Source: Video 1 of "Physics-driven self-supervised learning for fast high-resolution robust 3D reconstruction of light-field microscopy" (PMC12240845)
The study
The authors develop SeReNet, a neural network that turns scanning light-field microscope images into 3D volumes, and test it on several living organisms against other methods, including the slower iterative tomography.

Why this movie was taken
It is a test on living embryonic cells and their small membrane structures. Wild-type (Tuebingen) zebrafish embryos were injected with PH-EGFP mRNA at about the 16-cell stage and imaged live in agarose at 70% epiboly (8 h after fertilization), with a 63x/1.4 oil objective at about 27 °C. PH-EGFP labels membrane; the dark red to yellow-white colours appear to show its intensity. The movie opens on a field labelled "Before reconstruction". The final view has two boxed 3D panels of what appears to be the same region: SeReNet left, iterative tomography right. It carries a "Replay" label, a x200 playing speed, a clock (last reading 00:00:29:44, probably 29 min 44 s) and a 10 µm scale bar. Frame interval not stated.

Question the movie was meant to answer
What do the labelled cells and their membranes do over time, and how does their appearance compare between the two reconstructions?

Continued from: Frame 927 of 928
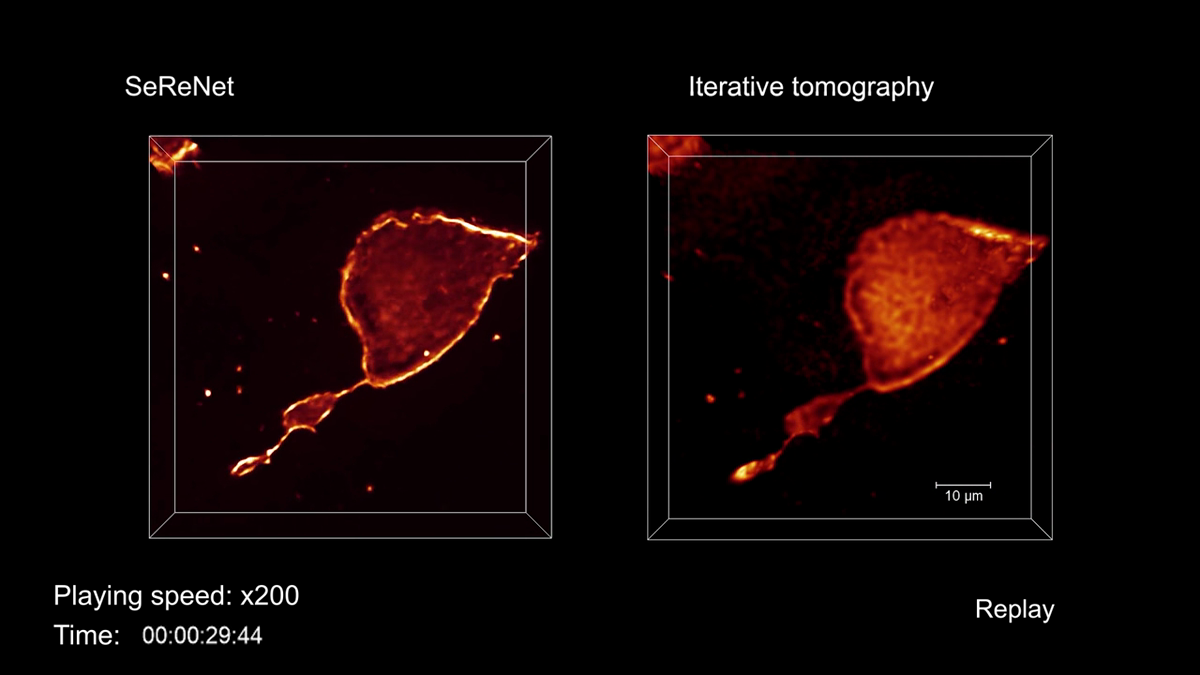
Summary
In this mosaic zebrafish gastrula, PH-EGFP, a membrane probe that binds phosphoinositides, outlines scattered cells that change shape separately but move in the same general direction. At 8 s the main cell is an arched sheet with a broad foot and two corners drawn into thin processes. By about 8 min a rounded front has spread forward while the foot lags and narrows into a two-edged strand. A filopodium-like spike reaches about 10 µm by 11.5 min and is gone by about 14 min; the corner processes are gone by about 6.5 and 12 min. From about 14 min the rear flank hollows and the strand thins to a thread, whose end remains as a small closed loop by about 21 min. By 29 min 44 s the compact body has travelled roughly 32 µm and the foot, now a bulb, about 9 µm. A thread and a swollen rear segment still join them. Actin-driven protrusion, actomyosin contraction and lagging rear adhesion probably produce this, but none is labelled. The shared direction may reflect a common cue or partly tissue movement; the lagging foot argues against whole-sample drift. The turn at 22 min 55 s is a change of view, not behaviour.

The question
The movie, titled as a test of visualizing migrasome formation, answers this partly. The cell's polarisation, advance and rear thinning are clear in both reconstructions (frames 289–469, 701 and the replay, 705–927). The bulb the authors label a migrasome sits at the end of a retraction fibre, but it forms as a remnant of the foot, and no detachment or signalling is seen. SeReNet shows thin rims, fine spikes and a continuous tail (251, 927). Tomography shows brighter interiors, fainter spikes and signal stretched along depth (469). Structures in both are probably real; tomography's curved contour, faint in SeReNet, probably outlines the thick part of the body. Edge-on (597), the flat face and the surrounding spots are mirrored between panels, so one is probably displayed reversed in depth. The body is cut off at the volume's limit in both, so its thickness, at least about 8 µm, is unresolved. No independent reference establishes which reconstruction is more accurate.

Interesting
1. The former broad rear becomes a swelling nearly cut off from the body by 29 min 44 s. The cell may be shedding cytoplasm as well as membrane. The narrowing is certain; shedding is a guess. Longer imaging with cytosolic and migrasome markers (such as Tspan4) could test it, with photobleaching to check continuity.

2. The front spike grows slowly over about 11.5 min, then vanishes within about 3 min. It points at the faint edge of a weakly labelled neighbour, so it could be exploring or anchoring before the front passes it. The sequence is clear, the contact and role uncertain. Actin and adhesion reporters, plus laser cutting of the spike, would test whether it steers the front.

3. PH-EGFP is bright along the convex side at first, along the leading edge at the end, and in the tail and bulb. In other work, PI(4,5)P2 is made at sites where migrasomes form (PMC10698254), so local lipid enrichment is possible if this PH domain binds it, but folded, steep or closely paired membrane is at least as likely. Ratio imaging against a lipid-independent membrane marker, with a binding-dead PH control, would separate these.

